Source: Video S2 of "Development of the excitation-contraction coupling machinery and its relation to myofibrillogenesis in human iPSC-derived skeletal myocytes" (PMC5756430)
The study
The authors grow muscle progenitors made from human induced pluripotent stem cells (carrying a doxycycline-inducible Pax7), switch them to low-serum differentiation medium, and follow over days to weeks how the contractile apparatus, the membrane junctions and channels linking excitation to contraction, and calcium signals develop.

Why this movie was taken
It is a live view of the culture on day 10 after the switch, in standard culture medium at room temperature (about 21 °C), with no stimulation described. Single panel, phase contrast, ×20 objective, inverted microscope; no fluorescent marker is shown, so grey levels reflect only optical contrast. The caption states 61 images at 100 ms intervals (about 6 s); the file holds 177 frames, about 85 distinct, so many are repeats and the exact time per file frame is unsure. No clock or scale bar is visible in the supplied frames.

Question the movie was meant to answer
Do the cells show any mechanical activity under ordinary culture conditions at this stage, and if so, where and in what pattern over time?

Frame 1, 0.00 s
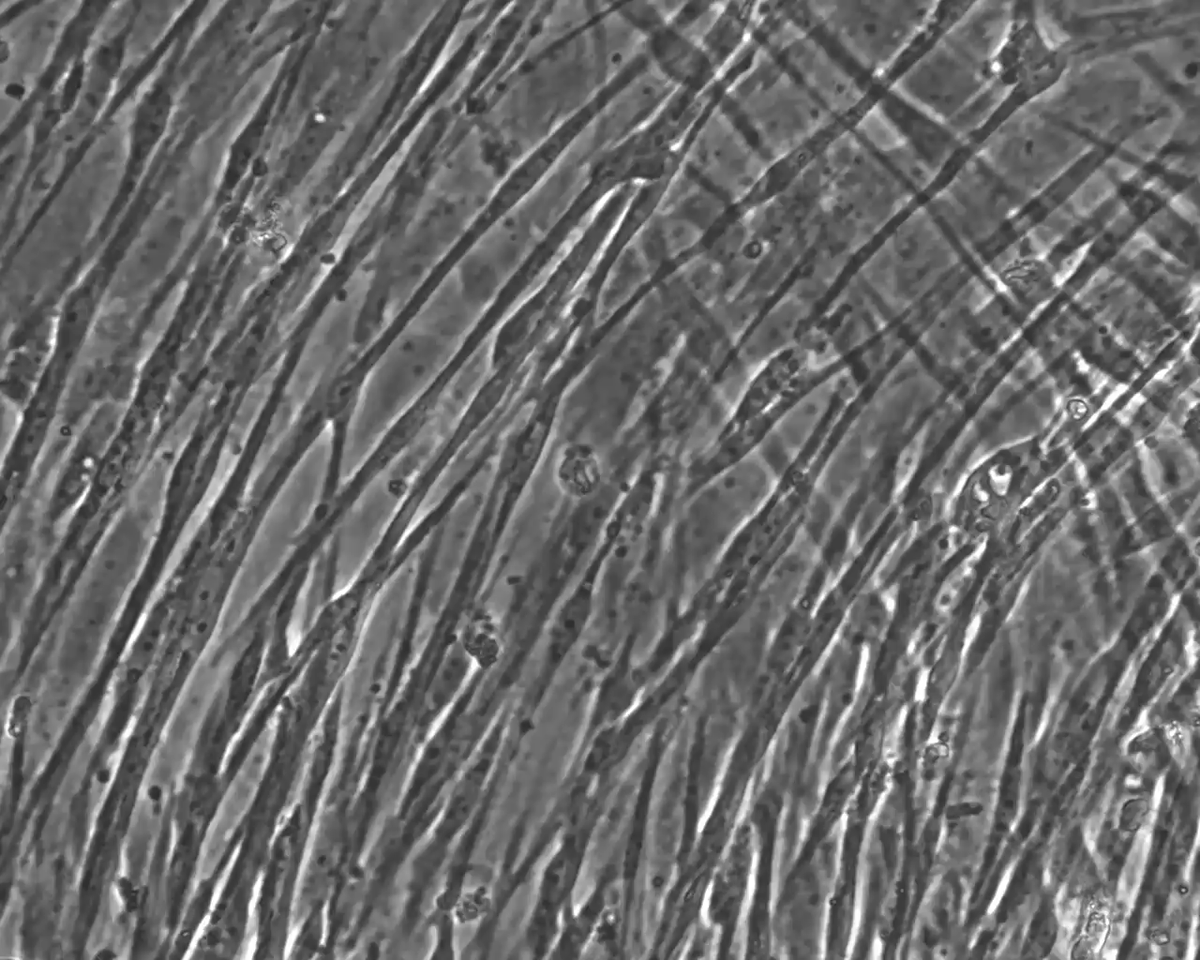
Human iPSC-derived myotubes, ten days into differentiation, have built a dense sheet of long, slender cells. Most run parallel, while toward one edge a second, out-of-focus set crosses them at a steep angle, so the culture is layered. Such myotubes form when Pax7-programmed progenitors leave the cell cycle, align and fuse. Some cells here have local swellings, perhaps where nuclei cluster, but phase contrast cannot confirm fusion or resolve sarcomeres at this scale. Flatter material between them may include unfused cells, and the scattered granular, rounded bodies are probably dying cells or remnants.

In skeletal muscle, membrane depolarization is sensed by CaV1.1, which opens RyR1 in the sarcoplasmic reticulum. The released calcium binds troponin, letting myosin pull on actin, and SERCA then pumps the calcium back so the cell relaxes. Twitching without a stimulus would suggest that at least some myotubes have working contractile machinery and an internal trigger, either spontaneous firing or spontaneous calcium release. It would not tell us which, and room temperature should slow the cycle.

The sheet is intact and anchored, but one frame cannot separate rest from contraction. The test is whether individual cells shorten and recoil, and whether attached neighbours are merely dragged along.

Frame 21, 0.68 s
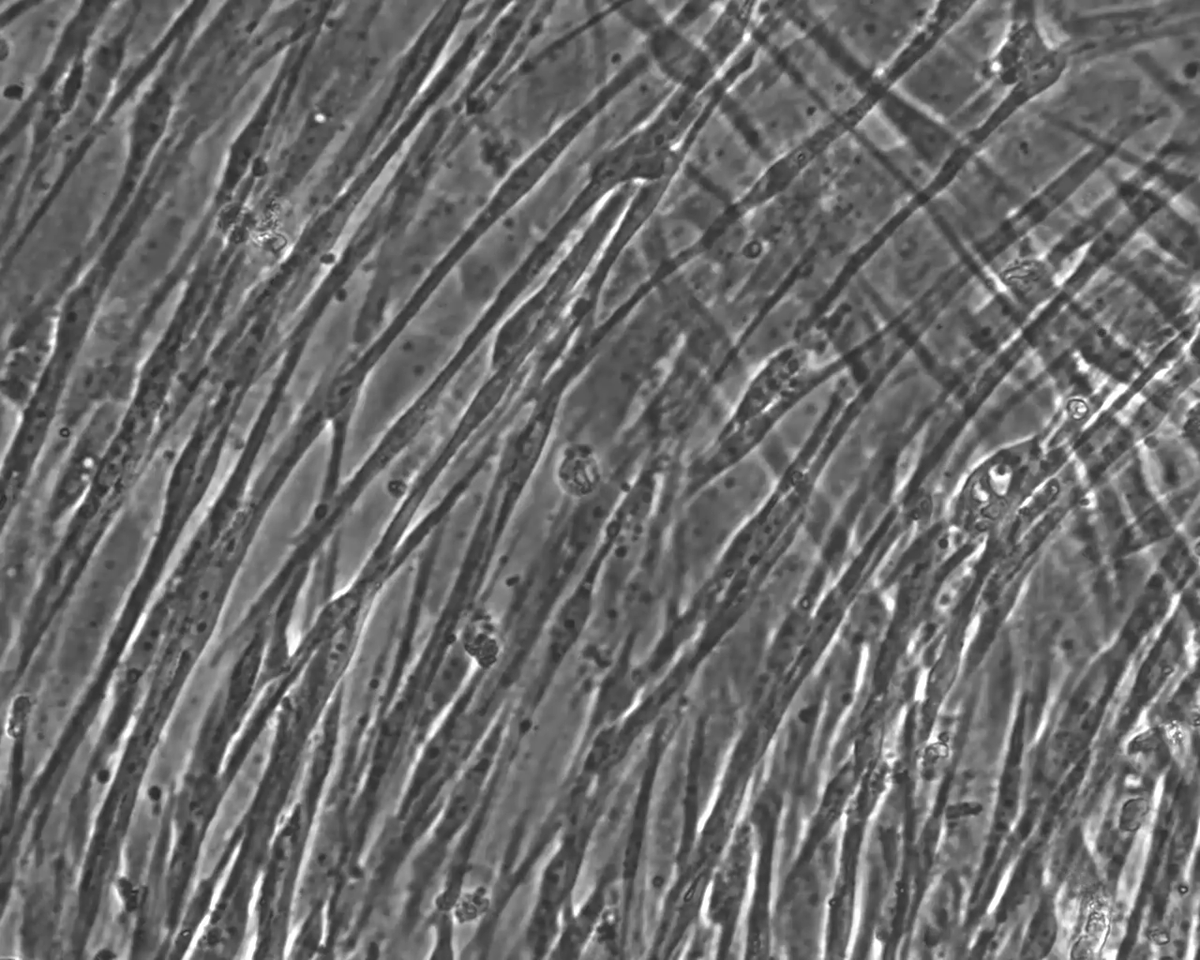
No myotube twitches over this interval. The swollen cell bodies, the branch points and the dense, vacuolated-looking group of cells near the crossing layer keep their outlines, and no cell shortens and then recoils. The sheet is not perfectly still, though: the dense cells and the middle of the culture creep toward the crossing layer, more than the outermost cells do, by only a few percent of a cell width and ever more slowly. That uneven, fading creep probably is the end of a relaxation from a contraction before recording began, though movement this small could also be slow settling.

The lack of a twitch does not mean that these cells cannot contract. In skeletal muscle generally, a single twitch is over within a fraction of a second, and cells that fire spontaneously can rest for seconds between events. The simplest reading is that no calcium release large enough to move a myotube abruptly occurred here. Small local releases, or tension held without shortening because the cell is anchored at both ends, would escape phase contrast. The interval therefore gives a near-resting baseline for judging any later shortening.

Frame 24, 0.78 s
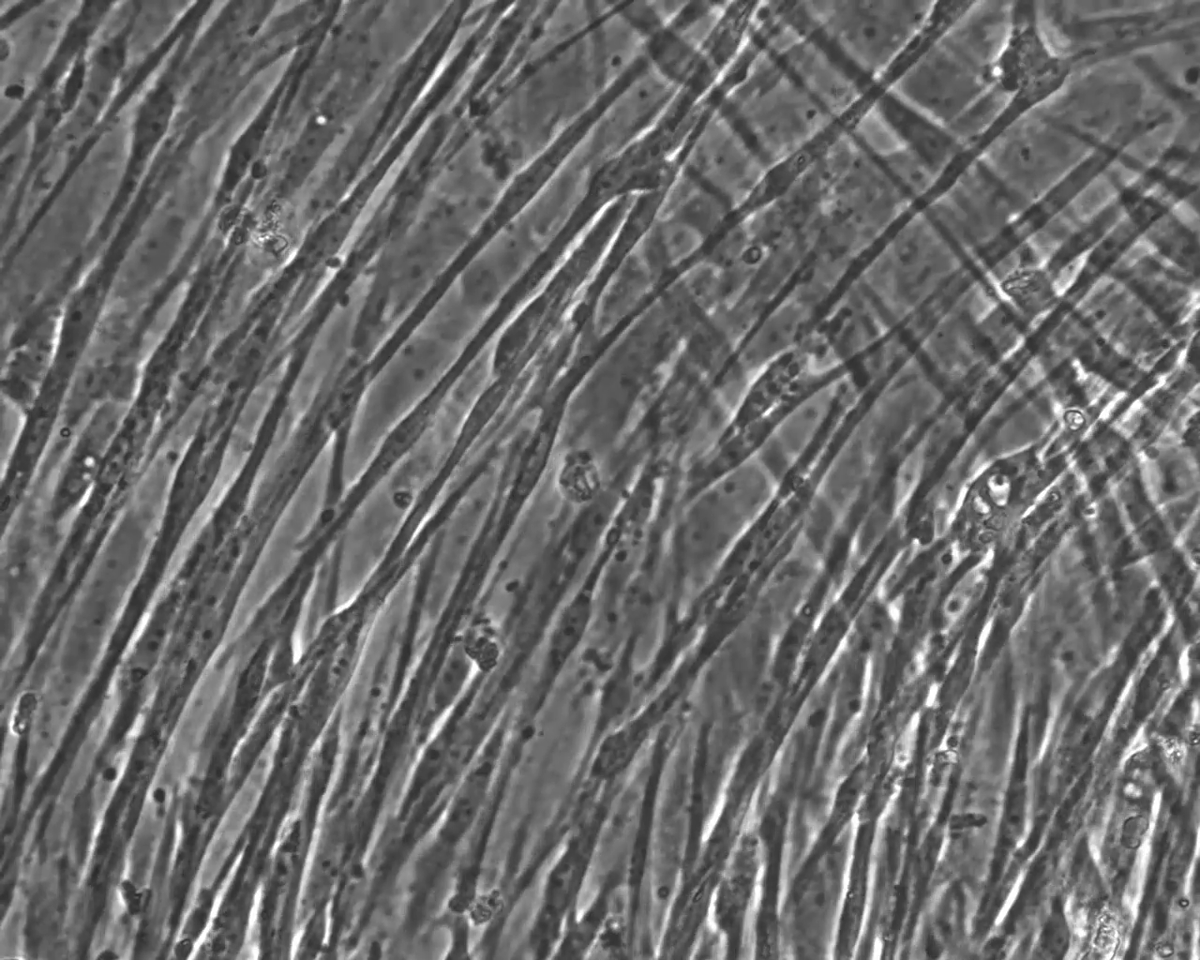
The quiet ends here: within about one acquisition interval, cells across most of the sheet are pulled away from the crossing layer. The dense region around and below the vacuolated group moves farthest, and the myotube end beside that group travels about twice as far as the vacuoles next to it. A bundle of branched myotubes between the middle of the culture and its far edge moves about two-thirds as far as the dense cells, while the middle between them moves only about half as far and the outermost edge cells move little. A bumped stage would shift everything equally, so this uneven strain points to force made by the cells.

The movement runs oblique to the cells' long axes in many places, so much of what is visible is probably neighbours being dragged. But the middle moves less than either side, so one region dragging all the others is unlikely; myotubes in both the dense region and the far-side bundle probably shortened nearly together. The abrupt onset fits a twitch better than slow remodelling, and implies that some day-10 cells can trigger and generate force unaided. Recoil is not yet visible, so relaxation remains untested.

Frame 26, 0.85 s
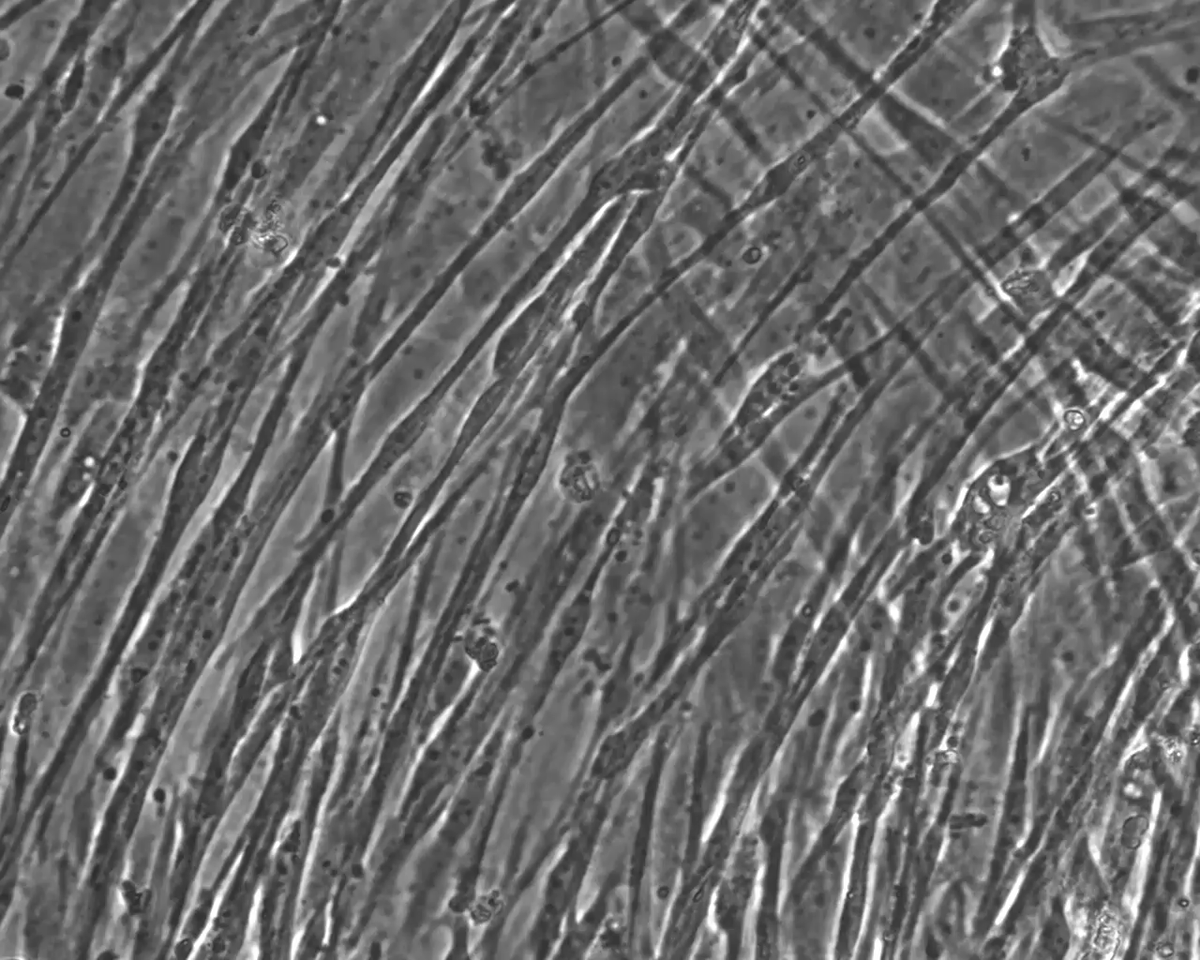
The sheet stays in the position it reached at 0.78 s, but this interval falls within a single acquired image that the file repeats, so the cells were not sampled again. The myotube end beside the vacuolated group, the vacuoles, the far-side bundle and the attached debris all keep exactly their places. Granules inside some myotubes look slightly sharper or softer, which is a change in image coding rather than a second contraction or a spreading wave.

The apparent pause therefore cannot show whether shortening has ended, is still building, or has reached a plateau. Calcium is probably still high enough for crossbridges to pull; room temperature, and perhaps immature SERCA pumping, would prolong that state. Without recoil, a twitch remains the likelier reading but is not proven.

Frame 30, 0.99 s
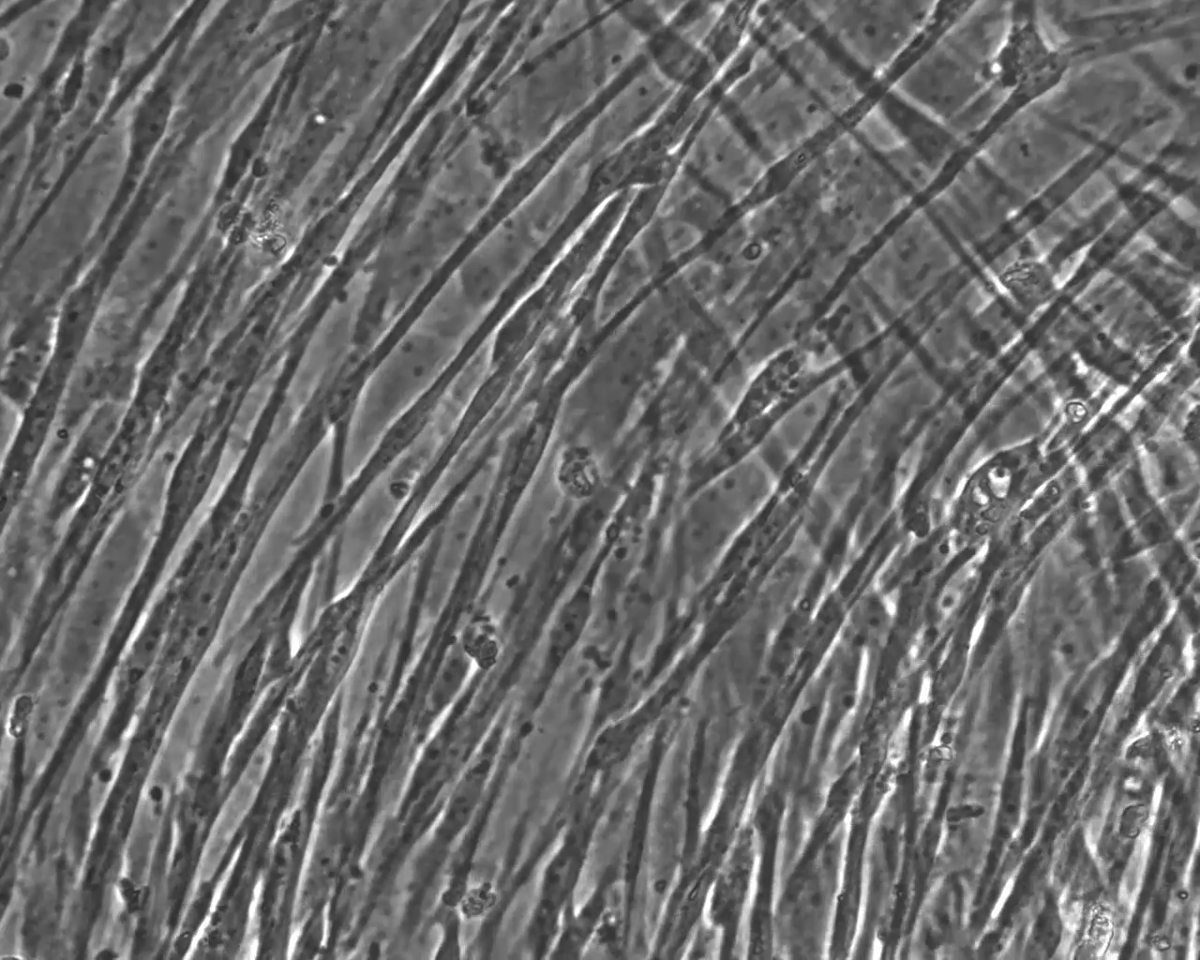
The contraction peaks and then reverses within this interval. At about 0.89 s the dense region below the vacuoles, the vacuoles and the myotube end beside them are pulled a little farther from the crossing layer, by something like a tenth to a quarter more, while the far-side bundle hardly advances and so had already almost completed its pull. By 0.99 s the whole sheet moves back toward the crossing layer and gives up about three-quarters of the displacement. The dense cells travel farthest, the far-side bundle recoils too, and the outermost edge barely shifts, so stage drift is unlikely.

The dense cells were still shortening after the bundle had nearly finished, which fits slightly staggered activation or slower force development there. Probably SERCA has then lowered calcium enough for crossbridges to detach, and the stretched neighbours and anchorage pull the sheet back. Phase contrast shows neither calcium nor tension. The reversal makes a twitch much more likely than lasting remodelling, but whether the cells have returned fully to rest is not yet clear.

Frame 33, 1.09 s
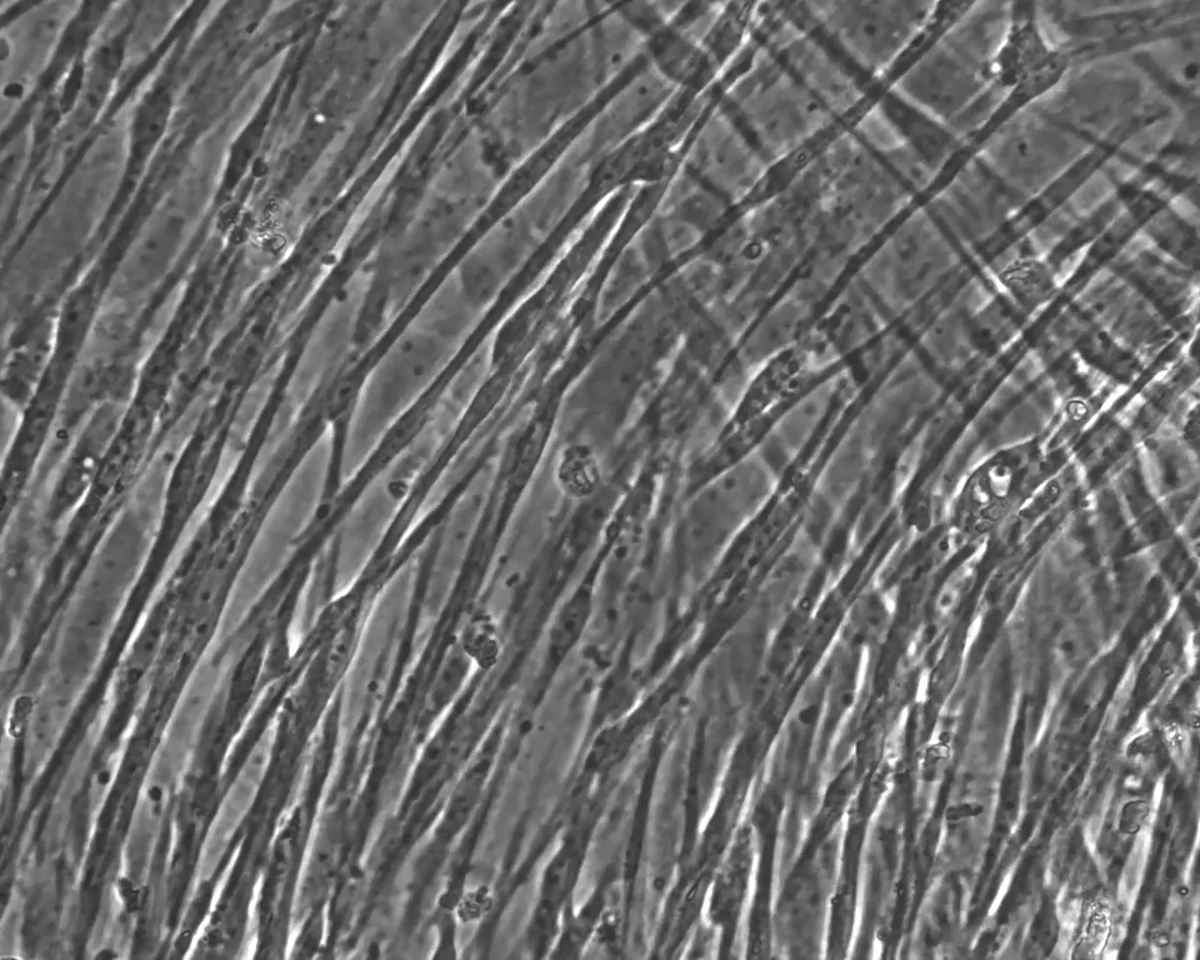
Relaxation enters a smaller phase. By 1.09 s the displaced cells have given up more than half of what remained at 0.99 s, leaving roughly a tenth of the full pull. The myotube end beside the vacuolated group slips a little farther toward the crossing layer, and the vacuoles and the debris on the dense cells follow by less than in the first recoil. The branched far-side bundle and the bodies riding on it also slide back, by about as much as the dense cells, with a sideways component. Both regions are therefore still unloading together.

The sideways component probably reflects coupled cells settling as their tension redistributes. A fast recoil followed by a smaller one would fit crossbridges detaching as calcium falls, with the last motion set by passive elasticity and drag. Steps this sparsely sampled cannot give a precise relaxation rate, or show that the cells have fully regained their resting length.

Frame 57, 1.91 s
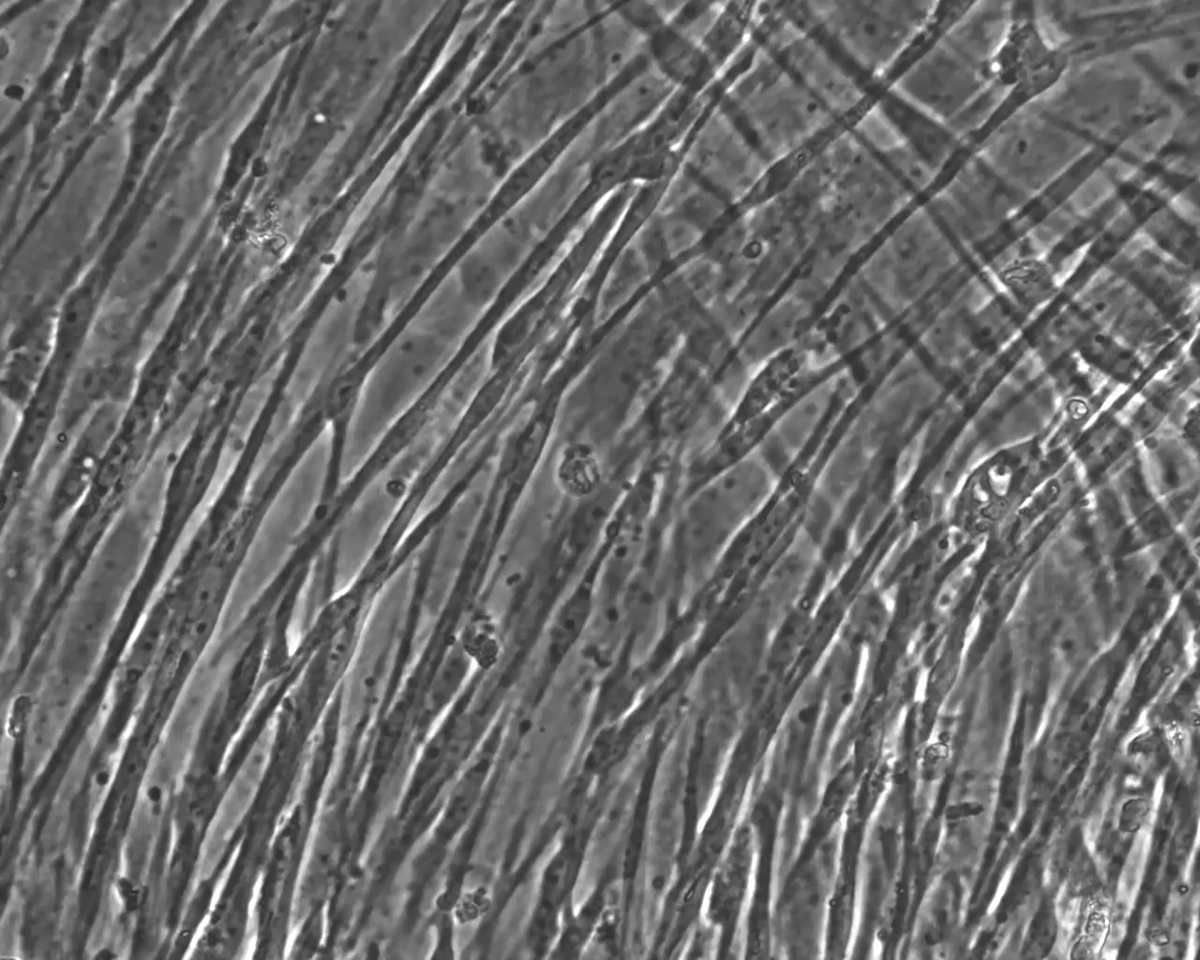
The fast part of the twitch is over, but the sheet goes on creeping toward rest. Much less than a tenth of the original pull remains by about 1.2 s, and the dense cells, the vacuolated group and the far-side bundle keep losing it ever more slowly, until only about 2% is left near 1.9 s. No group of cells starts a new pull.

The large movements, from first pull through the main recoil, took about 0.3 s, short enough for one calcium transient in which release was followed by reuptake and crossbridge detachment, though neither step is visible here. The creep lasts well beyond that, and its smooth slowing probably reflects viscoelastic cells and matrix relaxing, or a slow tail of calcium clearance. The absence of another abrupt movement weakens the idea that a second group pulling from the other end caused the recoil, because that contraction should itself have relaxed. It also argues against sustained, tetanus-like firing. One event cannot show whether twitches recur regularly, and phase contrast would miss activation too weak to move these anchored cells.

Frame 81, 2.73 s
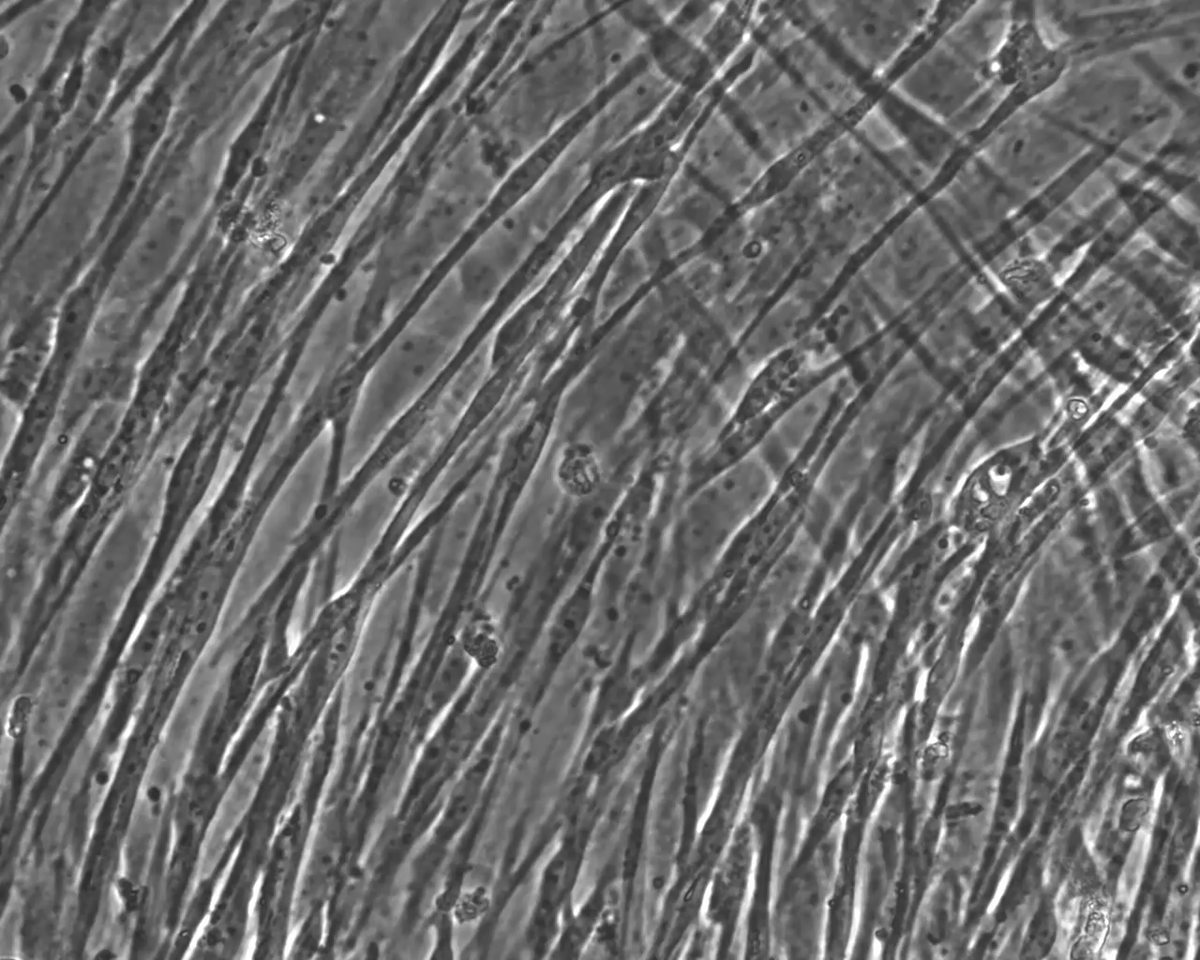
The myotubes do not contract. The dense cells and the far-side bundle that moved in the twitch, and the vacuolated group, lose only the last trace of their displacement, about 2% of the original pull, and are essentially at rest by the end of the interval. A few loosely attached dark bodies shift by a tiny amount on their own, so this is probably passive jiggling.

Nearly 2 s have now passed since the twitch began, with no repeat. If these cells fire rhythmically, their period is therefore longer than that. Membrane refractoriness in skeletal muscle normally lasts only milliseconds, so it is unlikely to explain a pause this long. More probably, no trigger has reached threshold, or the sarcoplasmic reticulum is still refilling after its release; phase contrast cannot separate these. The lasting quiet also fits cytosolic calcium having stayed below the level needed for visible shortening.

